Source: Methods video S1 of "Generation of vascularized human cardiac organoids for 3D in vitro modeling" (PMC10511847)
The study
A protocol for differentiating human pluripotent stem cells into a mix of cardiomyocytes and stromal cells, then seeding them in a collagen I and Matrigel mixture around two flexible silicone (PDMS) pillars in a 96-well plate insert to make cardiac organoids. The protocol then describes force analysis and immunolabelling.

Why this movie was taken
It is an example of the recordings used for force analysis, in which software tracks the left pillar. It is a single-panel, greyscale bright-field view with no fluorescent marker. The protocol uses a 4x objective with temperature and CO2 control, focused on the top of the pillar, and records 500 frames over 10 s (50 frames per second); this file has 500 frames. The dark elongated body is the organoid; the two pale upright rectangles are the pillars (designed 0.2 mm wide, 0.5 mm long, 0.7 mm high). The cell line, organoid age and any treatment are not stated for this movie; the protocol proceeds to force assessment on day 13 of organoid culture. No scale bar or clock is printed.

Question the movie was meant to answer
What, if anything, do the organoid and the pillars do over the recording, and can it be followed from the pillar position?

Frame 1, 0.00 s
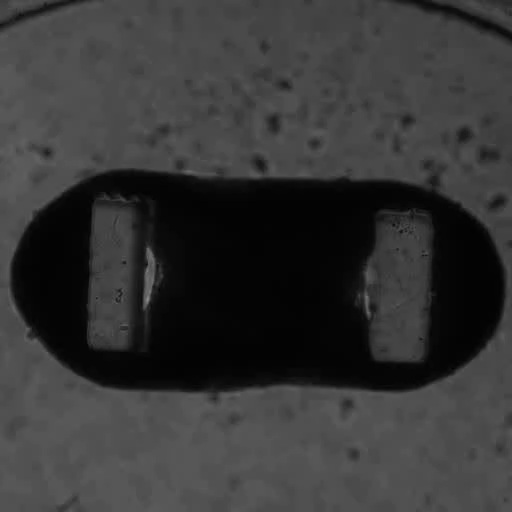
The organoid is a miniature heart muscle: stem-cell-derived cardiomyocytes and stromal cells that have gathered a collagen I and Matrigel gel into one continuous tissue around two flexible silicone pillars. In such tissues, an action potential lets calcium into each cardiomyocyte and releases more from its internal stores; calcium frees actin for myosin, and the sarcomeres shorten until calcium is pumped away. Gap junctions normally synchronise the cells, while matrix and stromal cells transmit their force. Each pillar acts as a spring, so a twitch should draw the pillars together and relaxation should let them recoil. The recording asks whether this happens and whether the left pillar reports it.

At this moment the organoid is compact and intact, so dense that it blocks nearly all the transmitted light, with rounded ends wrapping both pillars and a slight waist between them. Clear slits lie only on the inner faces of the pillars, as expected if the tissue pulls against their outer faces and lifts away inside. That suggests standing tension, probably from stromal compaction as well as muscle tone. One frame cannot show whether the organoid is beating or at which phase of a beat it sits; the shading along the left pillar's inner side could be lean or merely viewing angle.

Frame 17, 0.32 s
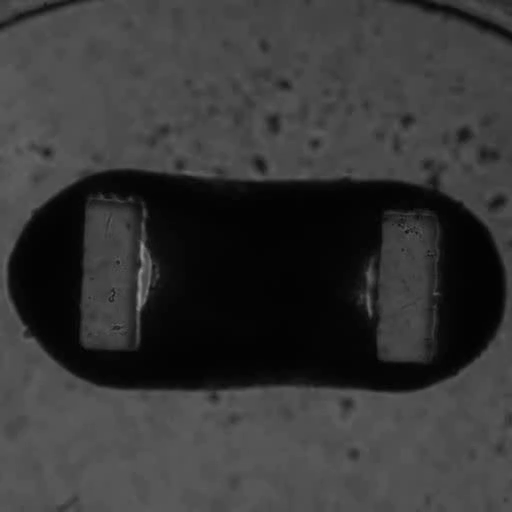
The organoid is relaxing from a contraction, so it is beating and the first frame caught it while shortened. The two pillar tops spring apart by similar amounts, each roughly 25 µm if scaled to the designed pillar width, while the debris around the tissue stays still, which rules out stage drift. About nine-tenths of the left pillar's recoil is over by 0.16 s; it then slows and nearly settles by 0.32 s. The sides of the tissue's mid-section draw back in as the muscle lengthens, as expected of a tissue that keeps its volume.

Underneath, the cardiomyocytes are probably pumping calcium back into their stores and out across the membrane. Cross-bridges then detach, and the bent silicone re-stretches the sarcomeres. Opposite movement of both pillars together suggests well-synchronised cells.

The shading beside the left pillar shrinks as it recoils, so it was at least partly inward lean. The left slit widens as its pillar top moves off it; the right slit only comes clear of its pillar. Both persist in the relaxed tissue, consistent with standing tension, though they could equally be gaps left when the gel compacted.

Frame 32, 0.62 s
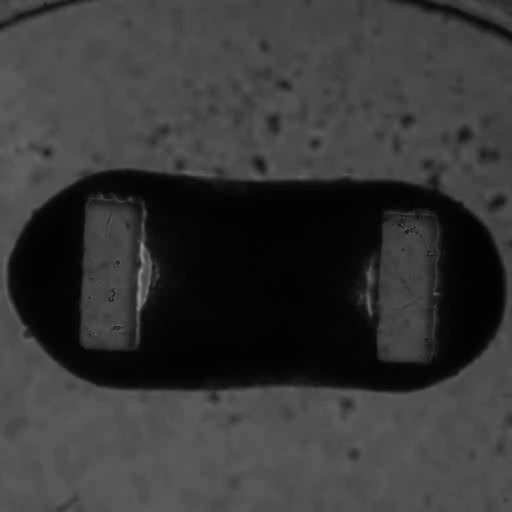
The organoid is resting between beats: both pillars and the tissue outline hold their relaxed positions for the full 0.3 s, so the recoil was essentially complete by 0.32 s. No part of the tissue visibly twitches on its own, which fits a muscle that beats as a unit, although its dense interior would hide small local movements.

Calcium in the cardiomyocytes is probably low, leaving few cross-bridges attached, while any steady pull from stromal cells and matrix is balanced by the silicone. Mechanical stillness need not mean electrical silence. If the organoid is beating spontaneously, some cells are probably drifting toward the threshold for the next action potential; if it is paced, they are waiting for a stimulus. This movie cannot tell which.

This steady position gives the left pillar a baseline for measuring the next twitch, but it cannot reveal resting tension without the pillar's unloaded position.

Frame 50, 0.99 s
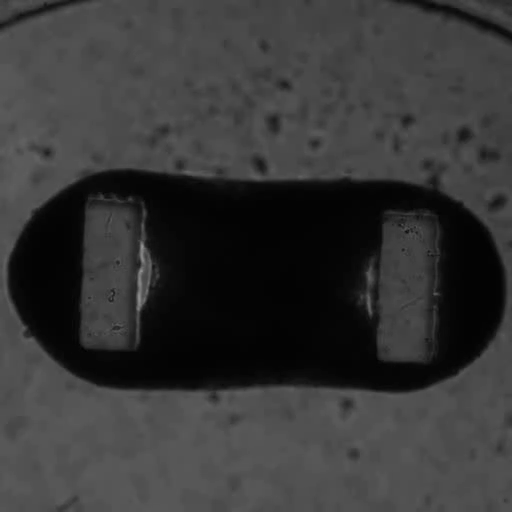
The organoid is still at rest, with both pillars and the tissue outline unchanged, so the quiet phase has now lasted almost 0.7 s since the recoil settled. A twitch like the first, whose relaxation alone took about 0.3 s, would have been obvious. The previous contraction began before the recording and the next has not started, so this cycle is longer than about 1 s, meaning fewer than roughly 60 beats per minute at this point.

The pillars also show no slow outward creep, so any viscous settling of the collagen and stromal network is finished or too small to see. The steady left pillar therefore remains a sound baseline. Sarcomeres are probably near their resting length, and a pause this long should give the cardiomyocytes time to reload their calcium stores and let their membrane channels recover. That readiness is inferred, since bright-field shows neither calcium nor voltage.

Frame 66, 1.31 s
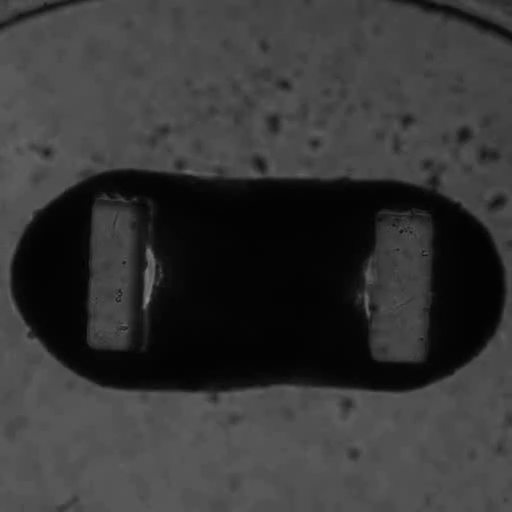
The organoid has fired its next beat. Both pillar tops hold their resting positions until about 1.07 s, then lean inward together, each by roughly 25 µm on the designed-width scale. About four-fifths of the left pillar's travel is complete by 1.21 s; it then slows and is almost stationary from 1.25 to 1.31 s, near peak shortening.

An action potential has probably spread through coupled cardiomyocytes, releasing calcium and letting myosin pull on actin. As the muscle shortens, its mid-section also widens by about 1%, most toward the left pillar, as a tissue of constant volume should. This widening reaches half its final size about 0.04 s before the pillars do. The centre may be activated first, or early shortening may take up slack before the pillars feel full force. Later shortening probably slows as pillar resistance catches up with cross-bridge force and calcium begins to fall. The pillars start together, supporting near-synchronous activation, although the pacemaker site or any stimulus remains hidden.

The excursion resembles the earlier recoil, so the first frame probably lay near a peak. That suggests a period of about 1.3 s, or 46 beats per minute, which the next beat can test. The left pillar clearly reports the twitch, but converting its displacement to force requires pillar stiffness.

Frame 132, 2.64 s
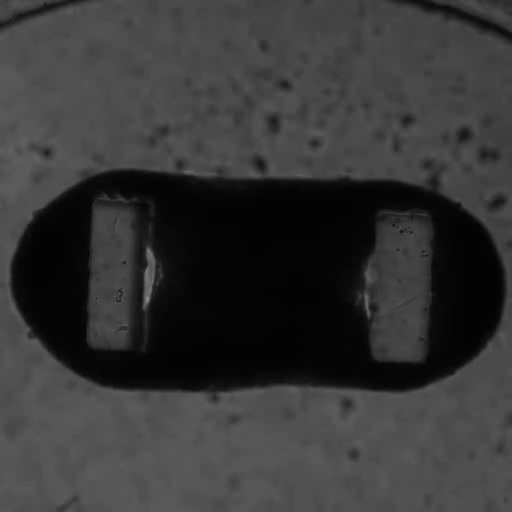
The organoid has completed one beat and shortened again, which supports the earlier estimate of its rhythm. Both pillars are within 2 µm of rest by 1.53 s, so all but a small tail of the twitch fits in about 0.45 s. They finish settling and stay at rest until about 2.38 s; by 2.41 s they have just begun to move, and by 2.64 s they are fully inward again. The last two onsets lie about 1.31 s apart, or 46 beats per minute.

The muscle therefore rests for about two-thirds of each cycle, probably long enough for the cardiomyocytes to clear calcium, refill their stores and recover excitability. Left-pillar excursion again reaches about 25 µm, from an unchanged baseline, so neither fatigue nor potentiation is apparent. The mid-section again widens slightly ahead of the pillars. Such similar beats probably reflect repeatable calcium release and intact coupling. Regular timing fits either an internal pacemaker or external pacing.

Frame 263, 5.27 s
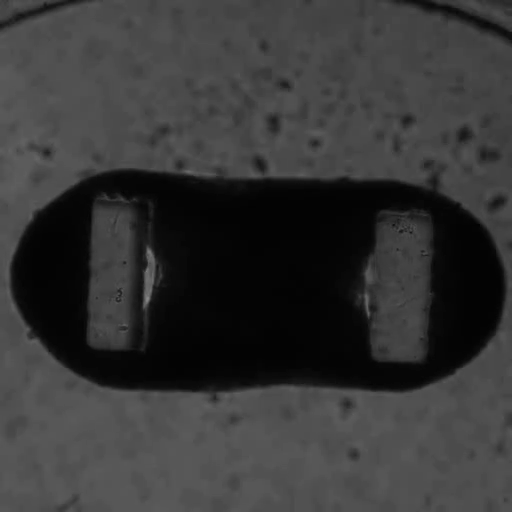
The organoid keeps the same rhythm and twitch size, so its contractile state has not visibly changed. It is shortened at 3.96 s, within 2 µm of rest at 4.12 s and still through 4.95 s. The left pillar is then a little over halfway inward at 5.11 s and near full excursion at 5.27 s. That cycle takes about 1.31 s, or roughly 46 beats per minute; the contracted states at 2.64 and 3.96 s fit the same interval.

The left pillar again travels about 25 µm, the right mirrors it, and the resting position shows no drift. Each beat therefore probably draws on similar calcium release, with relaxation complete long before the next activation and no tension accumulating between beats.

Such regularity argues against an erratic rhythm over these beats. The rate alone does not identify its source: similar engineered heart tissues have been paced at 1 and 2 Hz (PMC12683227), which makes a slower spontaneous pacemaker plausible here, but slower pacing remains possible.

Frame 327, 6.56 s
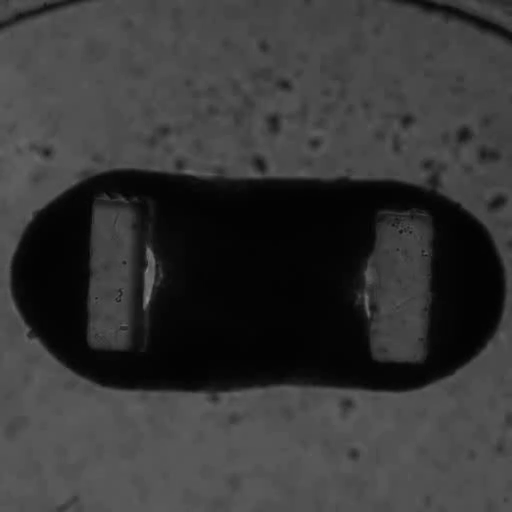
The organoid has run one more full beat without any visible change in its contractile state. The muscle near full shortening at 5.27 s has let both pillars recoil to baseline by 5.49 s, rests until about 6.3 s, and is shortened again by 6.56 s. The repeat interval of about 1.31 s still gives roughly 46 beats per minute. Cardiomyocytes are therefore probably repeating the same calcium release and clearance, with no sign of an extra or dropped beat in this cycle. The left pillar is drawn as far in as at 5.27 s, to within about 1 µm, so this beat is neither stronger nor weaker than the last.

The tissue cap outside the left pillar also moves inward, by about 10 µm, or 40% of the travel of the pillar top. The muscle probably grips the pillar below its free end, where a bending post moves less, although stretch in the cap could contribute. Converting tip movement to force would then need the tissue's height on the pillar as well as its stiffness; in a related device, uncertain tissue height made force readings variable (PMC12683227).

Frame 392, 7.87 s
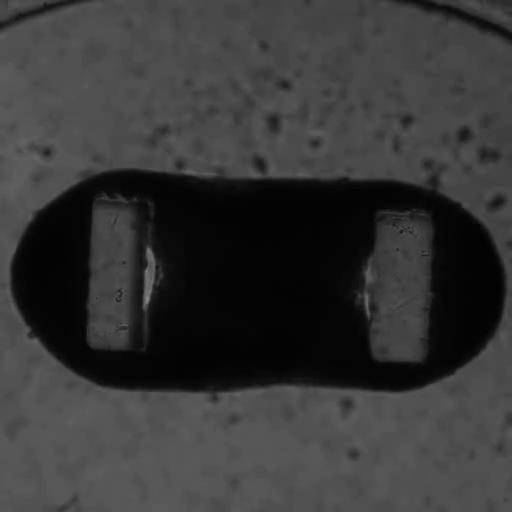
The organoid completes another beat in the same contractile state, and its rhythm now holds across a longer run. The muscle lets both pillars recoil to within about 1 µm of baseline by 6.78 s, rests without any extra twitch until about 7.64 s, and has drawn the pillars inward again by 7.87 s. Contracted states at the start and at 7.87 s, with five between, average 1.31 s apart, or about 46 beats per minute.

The left pillar is within about 1 µm of its position at 6.56 s and the right within about 2 µm, so the cardiomyocytes show neither growing nor failing force. The unchanged resting position and tissue outline also argue against accumulating tension, as might occur if the cardiomyocytes cleared calcium incompletely.

Such steadiness suits tracking the left pillar, but cannot separate a stable spontaneous pacemaker from external pacing.

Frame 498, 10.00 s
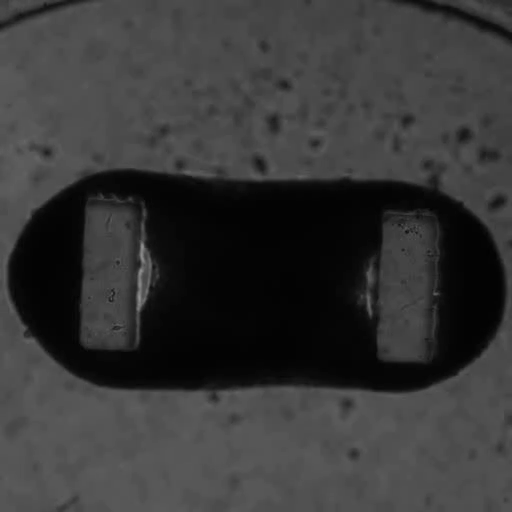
The organoid completes its last recorded beat and ends at rest, with rhythm and twitch size visibly unchanged. The left pillar rests at 8.69 and 8.85 s, is about a third of the way inward at 9.01 s and reaches about 25 µm by 9.18 s. About four-fifths of the recoil is over by 9.34 s, and the pillar is within about 1 µm of rest by 9.42 s, with no marked slow tail. Cross-bridges therefore probably detach quickly as calcium is cleared, and viscous drag in the matrix delays the recoil little.

Eight contracted states from 0 to 9.18 s average 1.31 s apart, about 46 beats per minute, and their peak left-pillar excursions agree within about 4%. The next beat would fall after the recording ends, so the final stillness is not a missed beat.

The pillar tops approach by roughly 4 to 5% of their spacing each beat, then return to the same baseline. Left-pillar position therefore reports beat rate, twitch timing and relative strength, but not force without pillar stiffness and tissue height, nor what sets the rhythm.

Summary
The organoid is a small heart muscle working against two silicone springs. In such tissues, an action potential spreads between coupled cardiomyocytes, calcium releases actin for myosin, and matrix and stromal cells pass the force to the pillars. Here the recording opens near the peak of a contraction, and both pillars recoil by about 0.32 s. The tissue then rests until about 1.07 s, when both pillar tops lean inward together by roughly 25 µm each, scaled to the designed pillar width. Most of that travel takes about 0.15 s, and the whole twitch lasts about 0.4 to 0.5 s. As the muscle shortens, its mid-section widens by about 1%, slightly ahead of the pillars, and narrows again on relaxation. Seven complete beats follow the opening recoil, about 1.31 s apart (46 per minute), the last beginning near 8.96 s and over by about 9.4 to 9.5 s. The organoid rests for about two-thirds of each cycle and returns to the same baseline, and peak excursions agree within about 4%. Calcium release and clearance are therefore probably repeatable, though neither was imaged.

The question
The movie answers this clearly for motion. The organoid beats rhythmically and draws both pillars together, and left-pillar position follows every beat. The pillars are inward at 0.00, 2.64 and 6.56 s and back at rest at 0.62 and 10.00 s, while surrounding debris stays put, ruling out stage drift. Left-pillar position in every frame shows seven evenly spaced twitches after the opening one, with no missed or extra beats. Rate, twitch timing and relative strength can be read directly. Force is answered only partly, because it also needs pillar stiffness, tissue height and, for resting tension, the unloaded pillar position.

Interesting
1. The rhythm is strikingly even: six successive intervals all fall within a few milliseconds of 1.31 s, a variation well under 1%. Spontaneously beating clusters of human stem-cell cardiomyocytes varied by about 2 to 3% over longer recordings (PMC6773847). This could mean external pacing or an unusually stable pacemaker; the regularity is certain over ten seconds, the cause is not. Longer voltage or calcium imaging without stimulation, then with an If blocker such as ivabradine, would help separate them.

2. The tissue end outside the left pillar shifts inward by about 40% of the pillar top's travel. The right end behaves differently: its tip barely moves, although its pillar bends similarly and its shoulders draw in by several micrometres. The tissue may grip the two pillars at different heights, or the right cap may change shape instead of shifting. I am fairly sure of the asymmetry at the tips, unsure of the cause. Side-view imaging and sectioning would test it.

3. Slits remain inside both pillars even at rest. Standing stromal and muscle tension could keep them open, or they may be gaps left by gel compaction; confidence is low. Blocking myosin with blebbistatin, then dissolving the tissue, would reveal active and passive resting tension from pillar recoil.

4. In every complete beat, the mid-section reaches half its widening about 0.04 s before the pillars reach half their travel. I am fairly sure of the order, unsure whether the centre is activated first or early shortening takes up slack. Fast calcium imaging along the tissue would tell.

